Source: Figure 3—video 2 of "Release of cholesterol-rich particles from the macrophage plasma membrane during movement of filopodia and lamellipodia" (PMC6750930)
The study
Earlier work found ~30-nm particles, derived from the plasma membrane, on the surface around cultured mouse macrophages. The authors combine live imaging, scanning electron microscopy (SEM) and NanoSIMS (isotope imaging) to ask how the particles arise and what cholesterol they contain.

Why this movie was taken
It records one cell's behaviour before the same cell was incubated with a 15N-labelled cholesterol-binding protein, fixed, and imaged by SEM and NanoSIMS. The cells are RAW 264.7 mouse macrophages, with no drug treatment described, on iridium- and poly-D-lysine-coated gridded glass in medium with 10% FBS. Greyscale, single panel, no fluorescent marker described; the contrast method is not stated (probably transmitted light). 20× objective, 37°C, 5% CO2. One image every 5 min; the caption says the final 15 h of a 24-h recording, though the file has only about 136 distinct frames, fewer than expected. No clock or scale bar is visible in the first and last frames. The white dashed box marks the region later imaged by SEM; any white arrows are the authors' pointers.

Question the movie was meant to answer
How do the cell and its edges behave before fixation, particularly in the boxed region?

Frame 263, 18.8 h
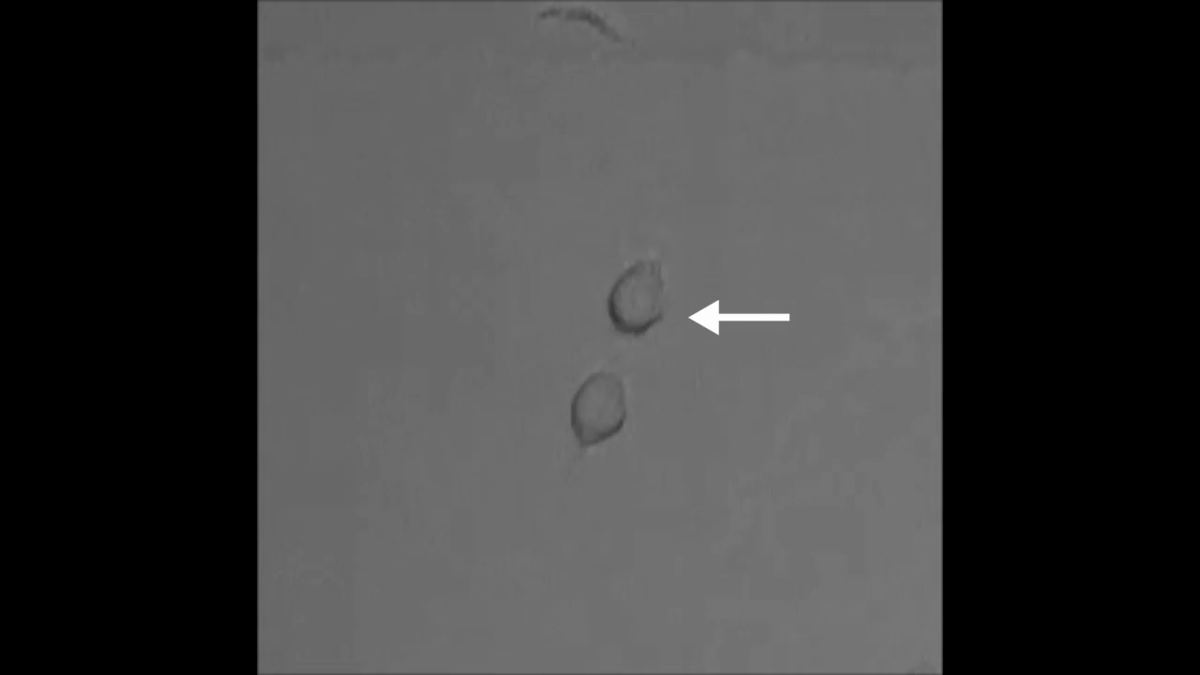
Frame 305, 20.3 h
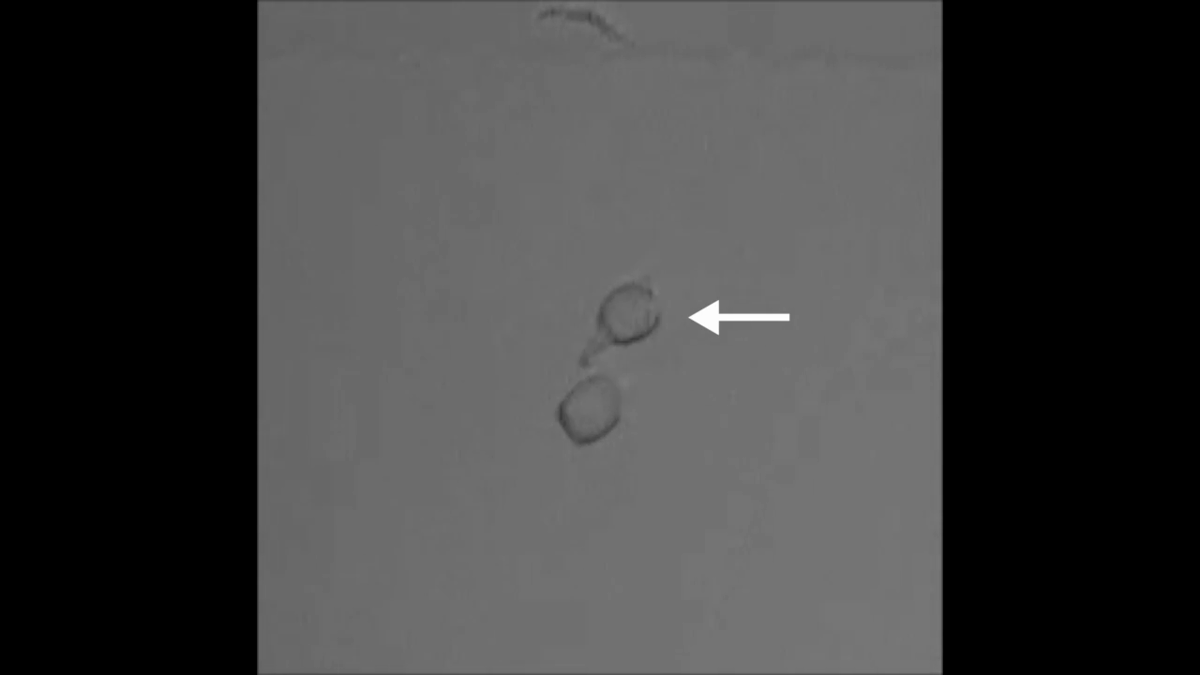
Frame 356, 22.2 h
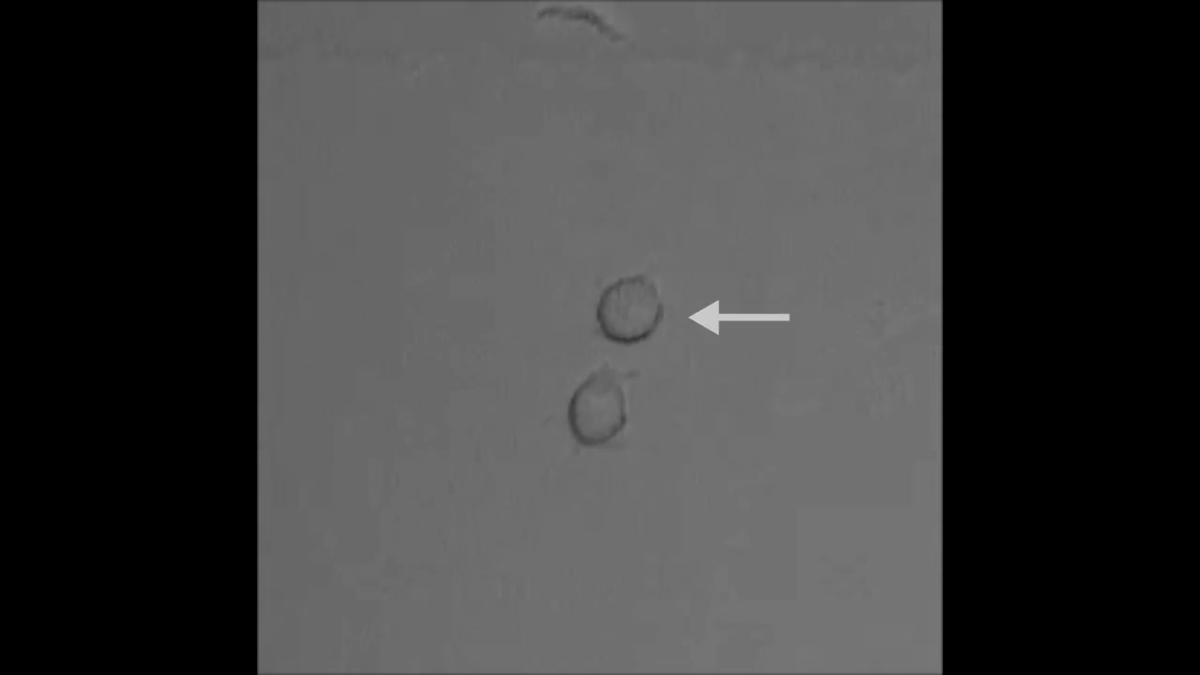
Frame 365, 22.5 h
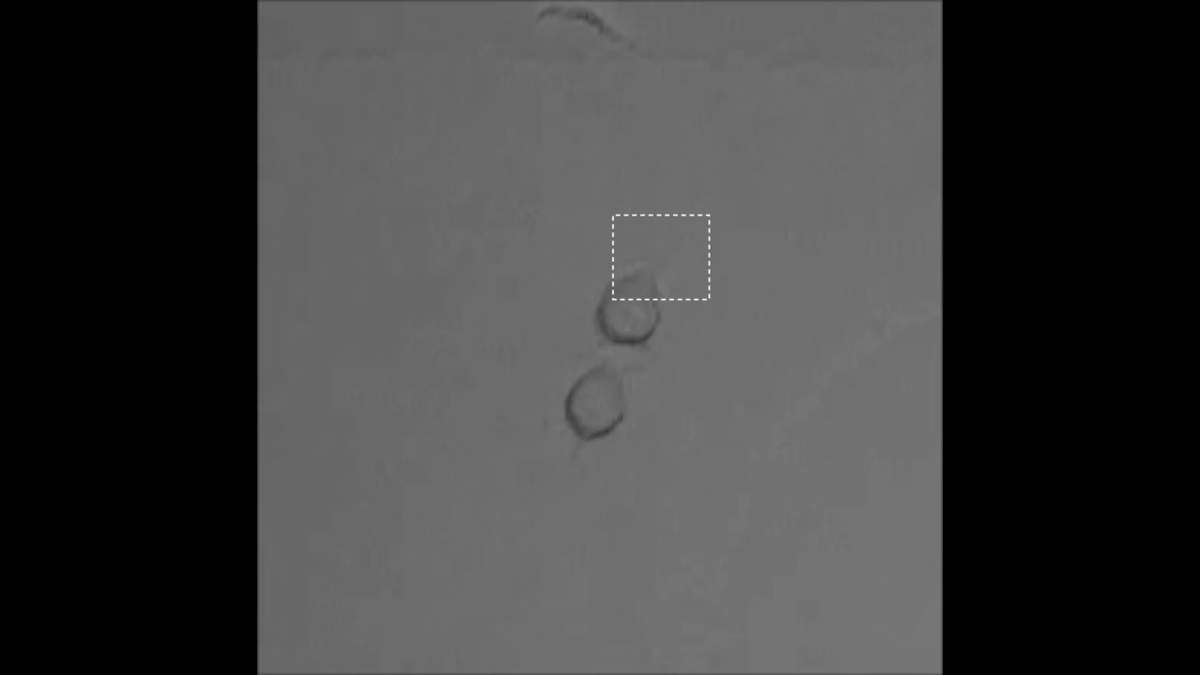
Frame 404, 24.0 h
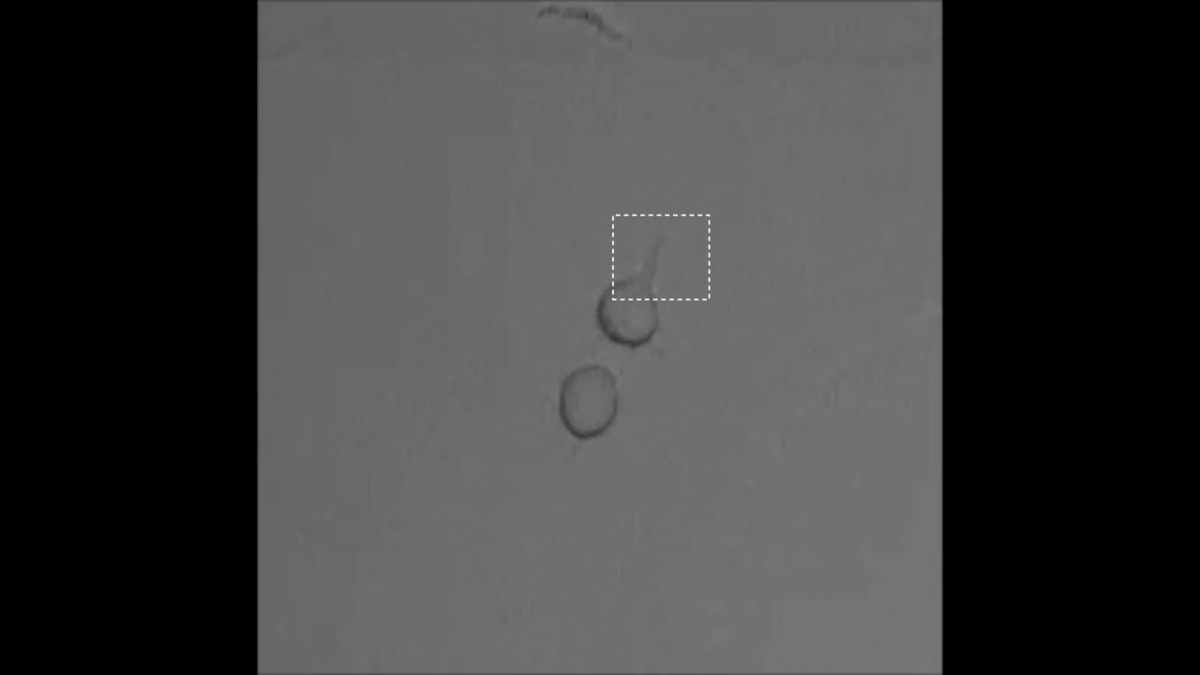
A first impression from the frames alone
A dark patch stays where a process tip stood while the shaft becomes unresolvable, and a process then spans the same spot. Seen: a long process with a widened tip at 23.7 h, an isolated dark patch at the tip site at 23.9 h, and a tapering process across that spot at 24.0 h. Similar patches stood off this pole at about 18.3 and 18.6 h. Established: withdrawing cells can leave membrane on adhesive glass, and adhesive feet can sit on threads too thin for a 20x objective. Inference: the foot outlasts its shaft and is then refilled or recaptured. If so, deposited membrane may be partly re-used, and particles in the box would be what remains after several rounds of deposition and recovery. This patch lies in the region sent to SEM, just before the recording ends.

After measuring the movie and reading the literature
Dark spot at macrophage process tip is short-lived
A dark spot really does stand alone beside a macrophage in one image, but it is shifted from the earlier process tip and similar spots come and go within one or two images, so a short-lived swelling on an unseen thread is more likely than membrane left on the glass and reused, although this movie cannot settle it.

What cannot be decided comes first. Whether the patch is joined to the cell, and whether deposited membrane is recovered, needs a membrane label and faster imaging. The search for a thread in the gap was inconclusive: the gap looks like blank glass, but the faintest visible shafts in the same rows are only slightly darker.

The first reader's sequence is real in outline, once, at one pole of one cell. Each image is shown about three times, so it is three images: a process with a dark foot, a lone patch, then a process across that area. The patch is well above noise and the stage did not move. It did not simply stay where the tip stood. Its centre is about ten pixels nearer the cell, and only 30% of it lies in the dark foot.

I counted six isolated patches: three here and three at one pole of another RAW cell in Figure 3-video 1. Four of six appeared where the previous image was blank. Three were gone in the next image and one had shifted. This fits a brief foot or swelling on an attached but unresolved thread, which I put at about 60%. A separate object in a peritoneal macrophage movie stayed still much longer, but that is one object of unknown nature.

Several measurements go the other way. Two of six patches, including this one, followed a visible foot. Two of six, including this one, were followed by a process at or near the spot. Feet in the second movie keep returning to nearly one place, and one patch there shifted outwards, not inwards. One of the six is separated from its body by only one clear row, and weak darkening remained on the axis after two of them. With images five or more minutes apart, a tip could extend, deposit material and recover it unseen.

The source paper reports particles left during repeated projection and retraction. Figure 3 shows this cell fixed with a process in the box, probably over the patch site, and a plume beyond it; it cannot test recovery. The mother's visible process reached beyond the daughter's, so distal particles may predate division; that is inference.

The nearest paper opened, PMC9950420, shows swellings on retraction fibres that form and shrink back in NRK cells. What remains new is small: similar brief, unlabelled patches at two RAW poles. The first reader's re-use idea is unsupported, not excluded.

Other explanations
1) Detached membrane promptly refilled or recaptured (first reader): about 15%. For: the gap; 2 of 6 patches then covered by a process; repeated use of one site. Against: 4 of 6 had no visible tip at the spot before, though one could have come and gone between images; covering is not uptake. 2) Migrasome-like swelling on a retraction fibre rather than an actin foot: subtype of the best reading, not separable here; PMC9950420 reports swellings that form and shrink back. 3) Full retraction and fresh regrowth between images, the patch being a raised ruffle or focus effect: about 18%; sampling cannot exclude it. 4) Debris: about 4%. Single-image dark spots occur elsewhere (frames 196, 370), though 370 is near the cell. The frame-94 spot I earlier called off-axis lies on the extended lower process axis and is not debris evidence. 5) Compression hiding the shaft: likely contributes, about 3% as sole cause; the -16 patch is well above it.

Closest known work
Nearest: PMC9950420 (opened, passages): swellings on retraction fibres that form and shrink back, or stabilise as migrasomes, in labelled NRK cells; swellings move along tubes in its model system. What is left as new: only that comparable brief dark patches, unlabelled and of unproved identity, occur at RAW process tips. PMC6750930 (source, opened): same cell; deposition, no patch or recovery. PMC10585809 (opened, passages): vesicles at tips of RAW 264.7 filopodia, some left on the coverslip; EM evidence, no flicker in the passages read. PMC7614879 (opened, passages): retraction fibres persist through mitosis and guide daughter respreading; MCF10A cells. PMC3791455 (opened, passages): macrophage filopodial contact induces local lamellipodium protrusion. PMC4167701 (opened, passages): filopodia adhesions and lamellipodial cycles in fibroblasts. PMC3914813 (abstract in search only): transient lamellipodia.

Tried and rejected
Drift and repeated frames: not the cause. Shaft search in frames 401-403: below detection, inconclusive. First background test invalid, as its grid took in the arrows and other non-blank pixels (sd 46.5); replaced by local sd and parallel strip. Frame 202, flagged by the gap search, was dropped from the isolated count because a shaft is visible. Frame 274 dropped: a faint spot was present in the image before and there is no clear gap. The inward shift was dropped as evidence for attachment after comparing Figure 3-video 1 frames 52-55. The static object in Figure 1-video 1 may have settled from the medium; kept as one comparison only. Exact mapping of the patch onto SEM was not possible from published images.

